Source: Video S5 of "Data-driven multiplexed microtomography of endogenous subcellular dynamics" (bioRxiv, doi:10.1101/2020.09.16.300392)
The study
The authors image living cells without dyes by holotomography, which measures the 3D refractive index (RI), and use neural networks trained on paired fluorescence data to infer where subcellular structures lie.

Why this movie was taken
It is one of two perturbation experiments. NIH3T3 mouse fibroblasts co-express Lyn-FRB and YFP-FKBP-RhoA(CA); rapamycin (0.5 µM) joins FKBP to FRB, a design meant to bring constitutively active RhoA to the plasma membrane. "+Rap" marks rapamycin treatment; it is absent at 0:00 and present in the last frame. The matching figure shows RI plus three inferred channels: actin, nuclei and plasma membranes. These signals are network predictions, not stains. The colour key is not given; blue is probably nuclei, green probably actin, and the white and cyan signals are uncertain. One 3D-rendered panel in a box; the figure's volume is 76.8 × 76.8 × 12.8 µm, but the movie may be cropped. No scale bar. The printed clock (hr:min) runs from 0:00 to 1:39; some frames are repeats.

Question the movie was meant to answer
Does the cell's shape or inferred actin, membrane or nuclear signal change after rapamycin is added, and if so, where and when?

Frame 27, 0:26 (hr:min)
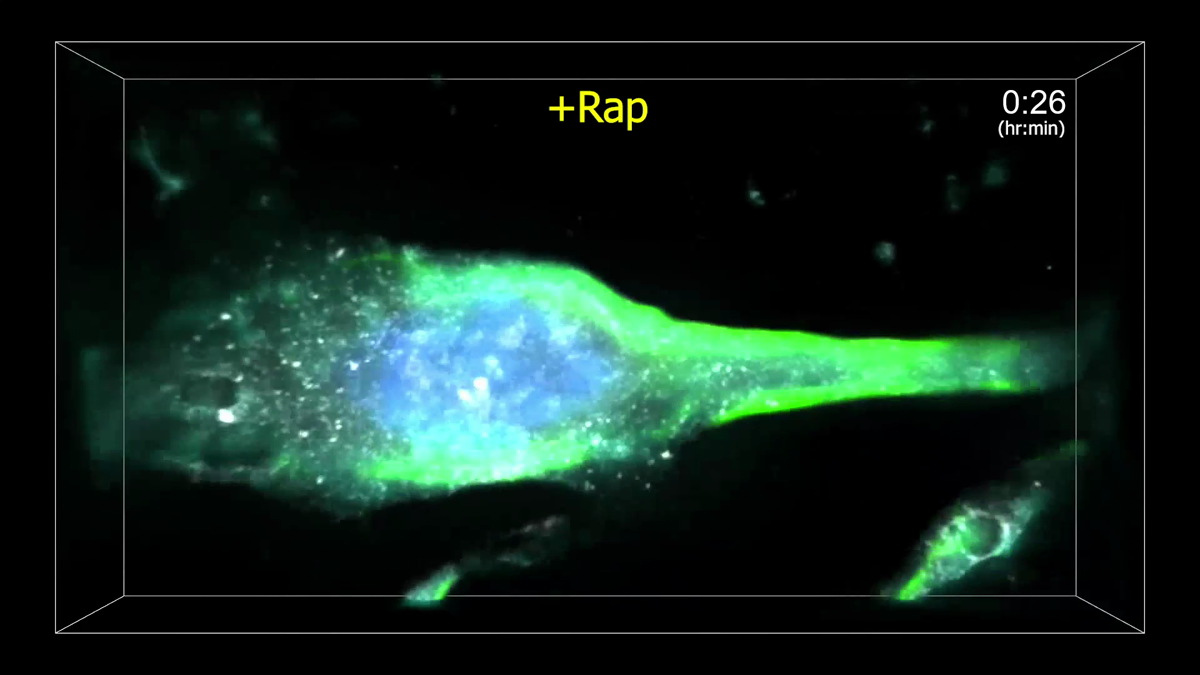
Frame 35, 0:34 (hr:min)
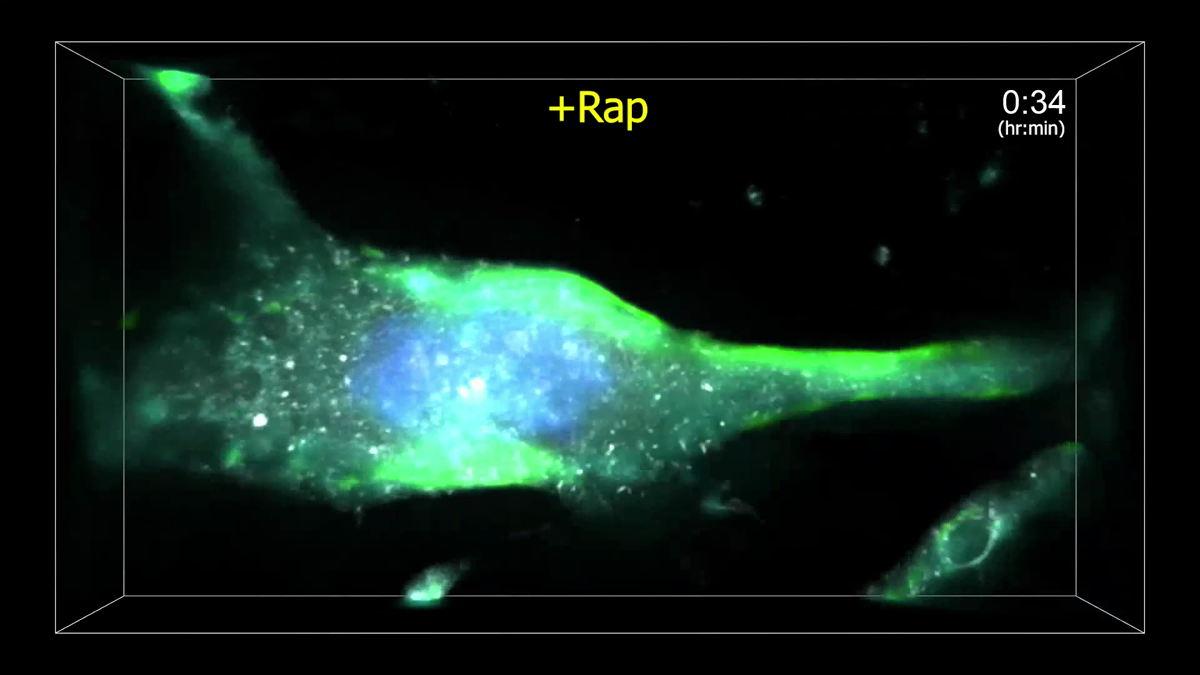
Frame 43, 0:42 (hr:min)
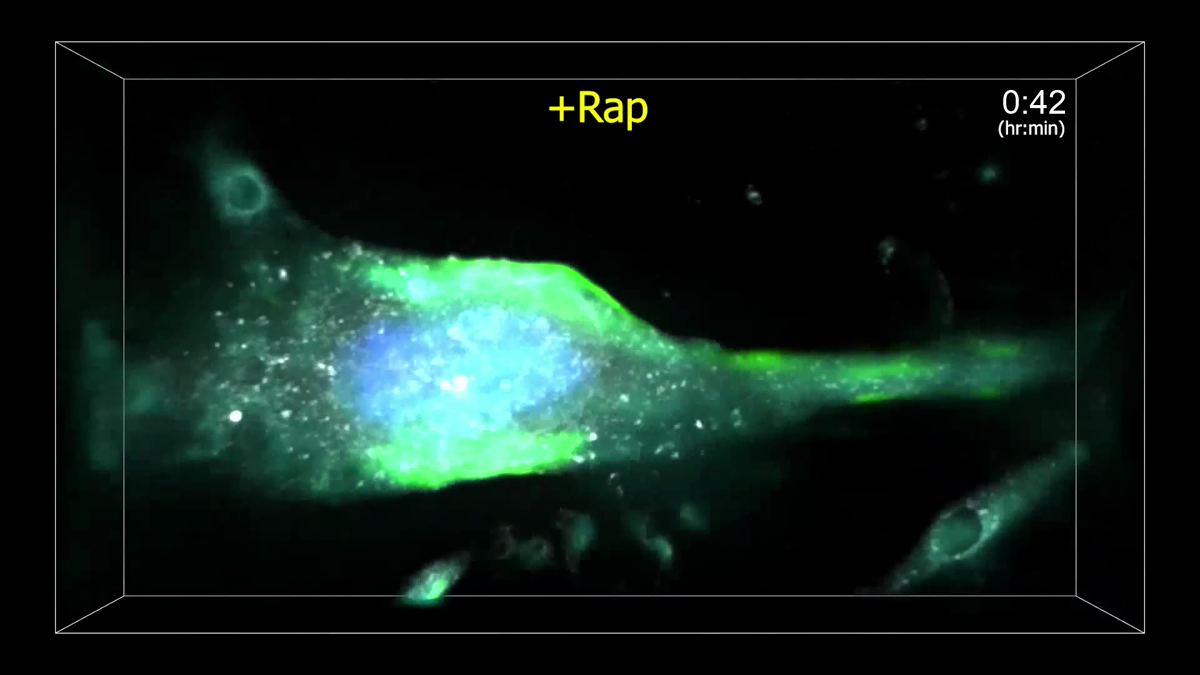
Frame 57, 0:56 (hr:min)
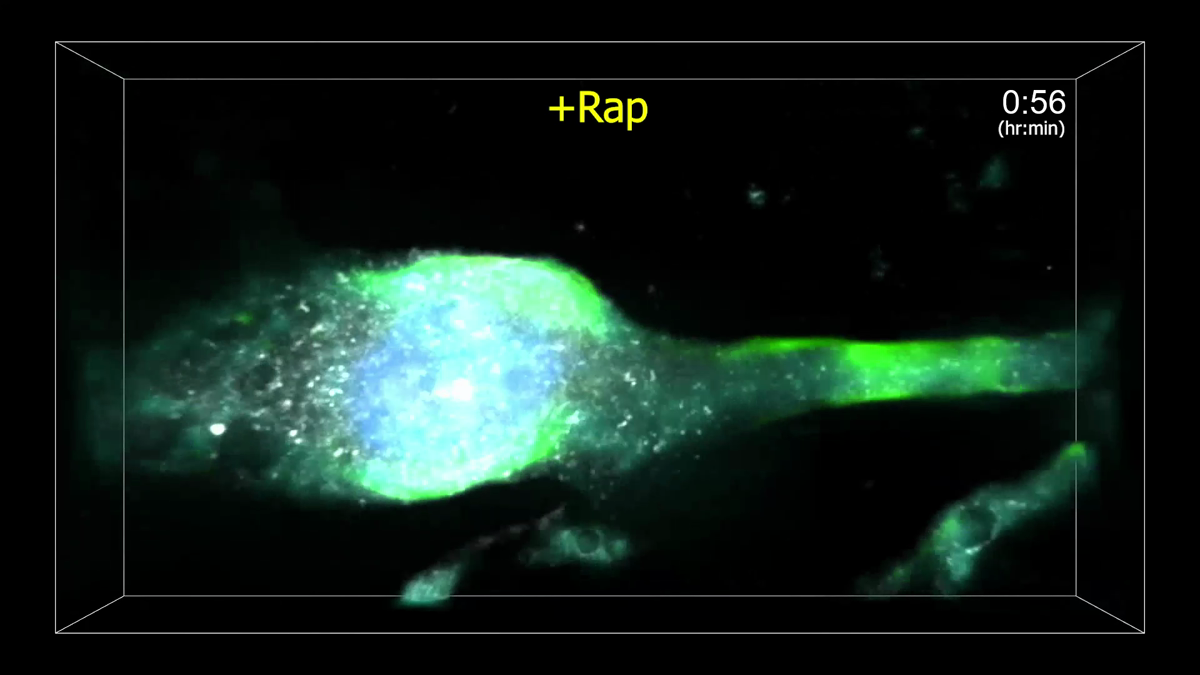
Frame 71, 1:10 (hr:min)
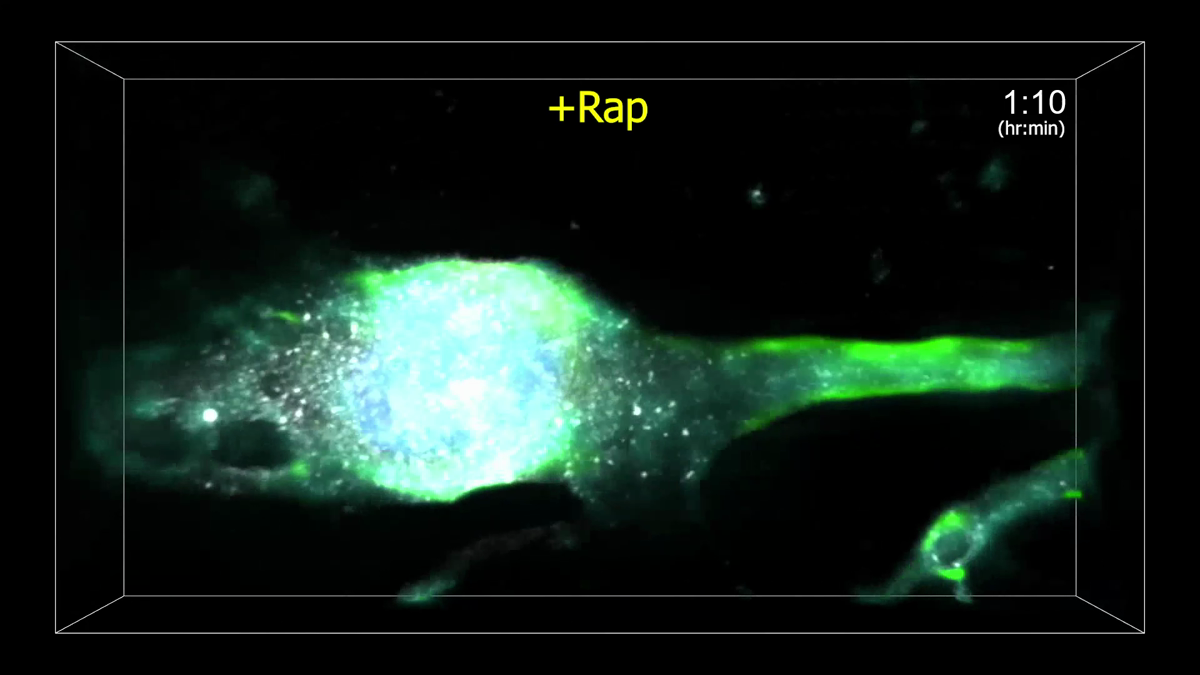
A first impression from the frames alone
Inferred actin repeatedly ends at straight transverse edges that barely move while the cell does. Seen: the lower perinuclear band stops bluntly at nearly the same place from about 0:26 to 0:45, although the nucleus drifts back. Around 1:10-1:22 the mound's process-side edge lies close to that same line and looks almost straight. The process segment has similarly abrupt ends, at similar places at 0:56-1:02 and 1:19-1:27. Inference: one explanation is stitching or patch-wise context in network inference, so that a whole patch switches its actin prediction on or off. The other is real compartment boundaries, such as a transverse actomyosin collar beside the nucleus and a fixed contractile segment in the process. The answer decides how much of the apparent actin cycling is biology.

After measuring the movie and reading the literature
Blunt ends of predicted actin: not simple tile seams
In one fibroblast movie where actin is predicted by a neural network rather than stained, some bright actin regions end bluntly; a fixed bright segment in the cell's tail is too short for a simple image-tile switch as we reconstruct it, but whether it is real actin cannot be decided without a real label.

The question is whether blunt ends of predicted actin belong to the cell or to the stitching of a network's output. The deciding tests, re-inference with shifted patches and a real actin label, cannot be run on a rendered movie, so causes stay untested. This is one cell, with one distinct volume about every two minutes.

The firmest observation is in the process. From 0:54 to 1:26 a bright segment about 12 µm long keeps both ends nearly still, creeping toward the cell body by about 0.5 µm per 10 min. In 17 of 17 volumes the actin proxy changes steeply across both ends, nearly fourfold on average, while red corrected for actin colour and blue membrane signal change under 10%. The process material itself hardly moves late on, so fixed ends alone do not imply an artefact.

Beside the nucleus the claim that ends barely move while the cell does holds only in part. The lower band's right end drifts back with the nucleus from 0:26 to 0:46 (r=0.70, n=11), but only as a shared trend: step-to-step changes do not correlate, nor do the next 20 volumes (r=-0.10). The left ends stay put for about 20 min, then move about 4 µm. The mound edge lies within 1.1 µm of the nuclear edge in 16 of 17 volumes but is straight only in some frames. I infer, at about 65%, that these ends mark the flank of the rounded nuclear region. Nothing here demonstrates an actomyosin collar.

Is it a tile? The paper used overlapping 256-voxel patches with spline blending. On my reconstructed 128-voxel grid, edges lie slightly closer to grid lines than chance (P=0.14), and with display gain a patch edge can be as steep as those seen. But one switched patch should be at least 253 px long, and the segment was shorter in 17 of 17 volumes. Simple single-patch switching is therefore unlikely; more complex patch effects are not excluded. Video S4, the only comparable movie, shows no interior blunt ends by eye, only a squared block at the field border.

What remains is a prediction or display threshold amplifying small 3D RI differences (about 55%) or a real static actin segment (about 30%). The authors do not discuss these ends, show only five time points in Figure 3F, and computed no uncertainty for this series. Tiling errors in CNN inference are already described. The message is modest: local predicted actin in this movie should not be read as biology without a real label or re-inference.

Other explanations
For the process segment: real fixed actin or contractile segment about 30%; simple tile or patch switching about 15%. 
Tile switching. Facts: 256-voxel overlapping patches, mirror-padded, spline-blended; 5 x 5 patches in Figure S2. My reconstruction: 128-voxel stride, borders near x=345, 600, 856, cross-overs near 473, 728, 984. For: edges at 370, 576, 835 and 1001 average 22 px from the nearest line (chance mean 32; P=0.14), so weak support at best; observed widths of 54-63 px overlap the 56 px a patch gives at 2x display gain. Against: one active patch is 253 px long or longer (329 px at 2x gain), and the segment was shorter in 17 of 17 volumes; patch borders carry zero blending weight; ends creep 5-7 px per 10 min. Combinations of several patches, or another kernel or stride, were not excluded. 
Real segment. For: persists over 30 min in a nearly static process. Against: no actin label; little RI or membrane step. 
Right end only, field-border or mirror-padding effect, about 15% (overlaps the above). For: S4 border block, right end 17 px from the last cross-over, RI fading beyond x=1020. Against: actin reached about 1100 in the first frames. 
Perinuclear ends as tile seams: about 15%, kept because co-movement tests are weak.

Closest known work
Nearest: PMC7020775 (opened): tiled CNN inference changes predictions near tile and object borders, in brain scans and satellite images. Same concern; differs in being segmentation, not predicted fluorescence. Left as new: only this description of one cell, and that a simple single-patch switch fits it poorly. PMC10914126 (opened): halo-based exact tiling removes tiling error; different data. PMC5477492 (opened, passages only): local RhoA activation drives actomyosin flow along stress fibres with real labels; no fixed blunt segment in passages read. PMC10907024 (abstract only): virtual F-actin staining.

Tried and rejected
Threshold-based extents: unstable where bands merge with the nucleus; steepest-gradient edges used instead. Raw red steps at process ends (1.6-fold) looked like RI steps but almost vanish after removing actin colour. Coherence of actin changes along the process: no break at edges or grid, but the synthetic patch-switch control dipped only to 0.84, so uninformative. My first reading that perinuclear ends follow the nucleus was narrowed: r=0.70 in 11 volumes, but r=0.17 for first differences and -0.10 in the next 20 volumes. Process texture displacement: early correlations too low to use.

